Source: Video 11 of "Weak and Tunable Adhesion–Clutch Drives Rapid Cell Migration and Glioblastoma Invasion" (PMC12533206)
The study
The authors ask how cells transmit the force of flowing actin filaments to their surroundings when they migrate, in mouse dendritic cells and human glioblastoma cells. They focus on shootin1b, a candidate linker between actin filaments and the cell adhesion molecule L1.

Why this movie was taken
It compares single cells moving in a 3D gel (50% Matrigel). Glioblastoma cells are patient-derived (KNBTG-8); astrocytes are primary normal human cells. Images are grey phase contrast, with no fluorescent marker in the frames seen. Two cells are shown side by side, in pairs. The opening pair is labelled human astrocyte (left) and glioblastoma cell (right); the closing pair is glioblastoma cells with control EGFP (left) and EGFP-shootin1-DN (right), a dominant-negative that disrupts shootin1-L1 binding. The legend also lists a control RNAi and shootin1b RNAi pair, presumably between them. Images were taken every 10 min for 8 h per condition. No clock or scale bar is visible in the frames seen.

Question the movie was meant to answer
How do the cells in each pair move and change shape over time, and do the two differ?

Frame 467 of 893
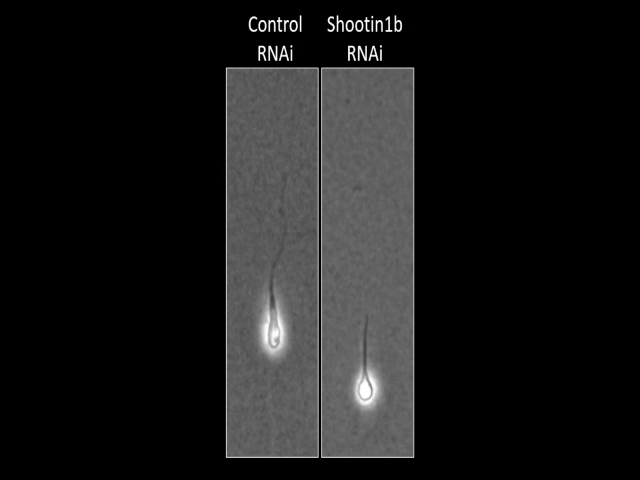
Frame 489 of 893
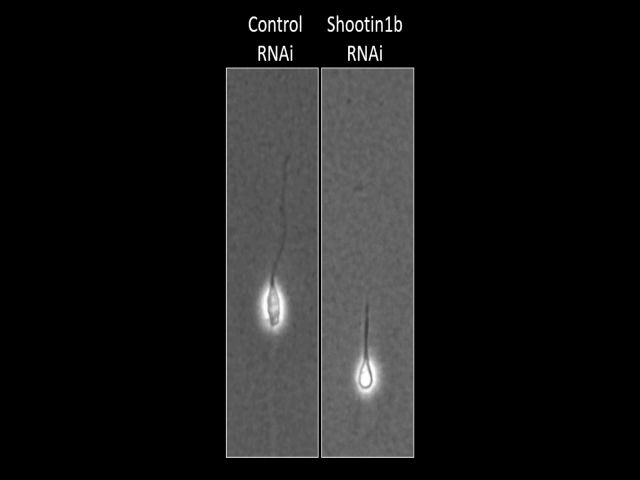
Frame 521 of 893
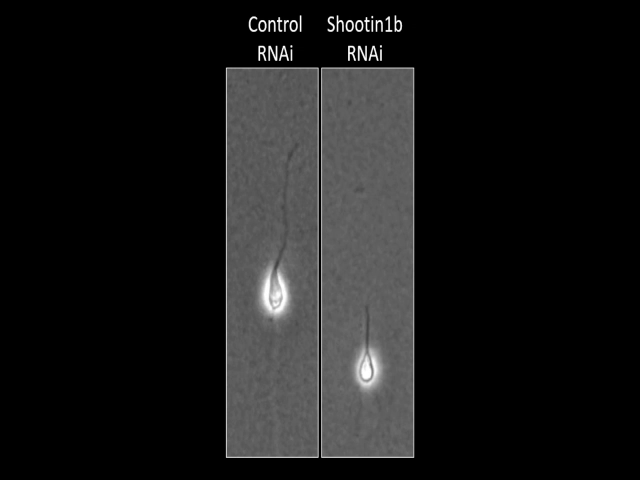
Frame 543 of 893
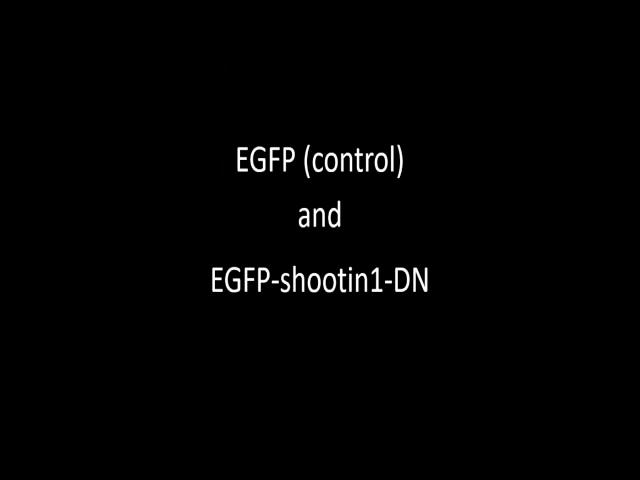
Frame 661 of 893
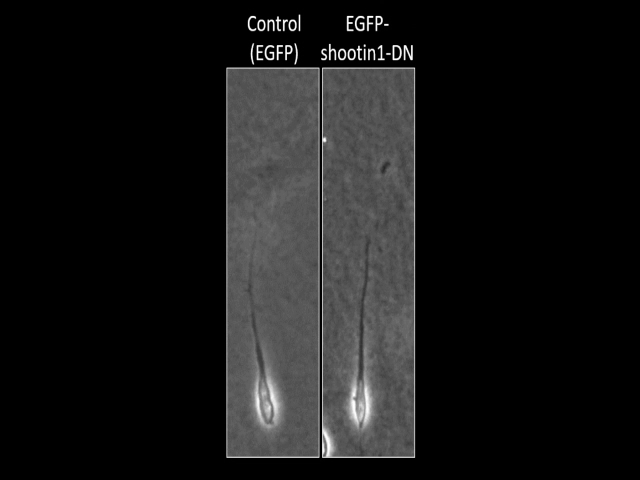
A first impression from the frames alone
Waisted, multi-lobed somas appear in both control cells but not clearly in the perturbed cells. The control RNAi soma forms a waist and a small rear lobe at 477-489. The EGFP control soma is two-lobed at 725, three-lobed at 760 and two-lobed again by 780, then compact at 800. The RNAi and DN somas stay egg-, pear- or spindle-shaped, apart from a small bright front compartment in the RNAi cell at 497 and a DN side bump at the start. The notes describe lobes cell by cell but not this pattern. Inference: strong front traction plus rear contraction may load the soma enough to constrict it. Faster cells may also simply meet more tight pores.

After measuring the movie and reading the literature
Tumour cell pinches at one gel spot
Two control brain tumour cells form waists while crawling through gel, and in one of them the waist stays beside a visible speck in the gel while the cell body moves past it; one cell per treatment cannot show that the treatment removes waists.

The decisive tests are missing: no label for gel, nucleus or myosin, and one cell per condition. Within that limit, the waists are real in 2 of 2 control transfected cells and clear in 0 of 2 perturbed cells, with one faint neck in the RNAi cell. The control RNAi soma carries a waist and small rear lobe at 473-485; the EGFP soma is lobed at 711-727, 755-775 and 779-783 and compact by 799.

Does a waist travel with the cell or stay in the gel? In the control RNAi cell it stays: y = 247-249 px while the soma's centre moves 13.6 px and the background 0.7 px. A small dark speck lies beside the cell's process there before the soma arrives and reappears behind it at the place predicted by image drift, so it belongs to the gel; during the waist it should lie about 2 um away at the cell's left edge. That looks like a body indented by something in its path. It is 1 of 4 episodes. In the EGFP cell the waists of 755-769 move forward at half the soma's speed, another comes and goes while the cell barely advances, and no gel mark was evident at those sites. Those lobes may instead be contraction or blebbing of the cell itself.

Does shootin1b matter? Untested. Perturbed cells travelled 42 and 52 px, controls 118 and 133. Pooled, 1.5 episodes are expected and none clear seen, chance about 0.22. Matching distance gives mixed results. About half of control RNAi stretches as long as the shootin1b RNAi path are also waist-free (18 of 35), so that pair shows nothing. But no EGFP stretch as long as the DN path is waist-free (0 of 27), so DN is smoother than its partner. These stretches overlap and come from one cell, and the controls differ from each other as strongly. The untreated cell, with no clear waist over 193 px, could not be scored.

Figures 6 and 7 show three stills per cell and plot speed; no text found mentions soma waists. Videos 12 and 13 show only tips. Hourglass deformation of glioma cells in brain is known, and a matrix-fixed waist in Matrigel is known for Toxoplasma.

I commit to a local gel obstacle for the control RNAi episode (about 65%), to no single cause for the EGFP lobes, and to about 10% for a shootin1b-dependent effect as the novel case. What remains is one good example of an ordinary event and a cheap test: rescore the paper's own 165 cells, blind, per distance.

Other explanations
1. Shootin1b-dependent traction plus rear contraction pinches the soma (about 15%). For: DN is smooth over 52 px, while 0 of 27 EGFP stretches of 51 px are waist-free; 0 of 2 perturbed somas are clearly lobed. Against: 1 cell against 1, overlapping windows; the RNAi pair does not differ (18 of 35 control stretches waist-free); controls differ from each other as much (1 against 3 episodes); pooled P about 0.22; no force or myosin data in this movie. Untested, not excluded.
2. Cortical contraction or blebbing, unrelated to shootin1b (about 35% for the EGFP cell, about 10% for control RNAi). For: lobes change within 10-30 min, bright rear lobe at 779-783, forward drift. Against: does not predict a waist fixed to the gel.
3. A matrix-anchored adhesion or contractile ring made by the cell (about 10%). For: predicts a fixed waist, as in Toxoplasma in Matrigel. Against: 1 of 4 episodes, not once per body length, and a visible speck sits at the site.
4. Artefact (<5%). Visible by eye and on both outlines; drift during the episode is 0.7 px. The RNAi soma is saturated inside, but its outline is clear.

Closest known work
Nearest: PMC5293275 (opened), a model of glioma invasion that reprints and describes Beadle et al. 2008: glioma cells in brain advance through a dumbbell or hourglass deformation of body and nucleus, with myosin II. Same: soma waist during forward movement behind a leading process. Differs: brain tissue, labelled nucleus and myosin, no shootin1b. Beadle's original was not opened. Left as new: one example in Matrigel of a waist held beside a gel speck, in a shootin1b study.
PMC9839348 (opened): in Matrigel a Toxoplasma constriction stays fixed relative to the matrix, attributed to an attachment ring rather than a pore. Differs: organism, scale, once per body length (99 of 99 parasites).
PMC11338266 (opened, passages): nuclear deformation in hydrogel constrictions.
PMC11790904 (opened, passages): shootin1b and leading process extension in neurons; no waists in the passages read.
PMC6627020 (abstract only): nuclei deform and recoil in pores.

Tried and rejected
A first outline tracer gave false deep waists in the shootin1b RNAi cell; it was rebuilt. Rear-end hits remained false, so raw frame counts (26, 16, 17, 3) were discarded for eye-checked episodes, which were not scored blind. The untreated cell could not be traced. A fixed-waist reading for all episodes was rejected: EGFP 755-769 drifts and 711-727 is uninformative. My first statement that travel alone explains the contrast was narrowed, because the distance-matched EGFP/DN comparison goes against it. Two speck detections (431, 455) and the 497-501 ones picked up the process or soma edge and were ignored.

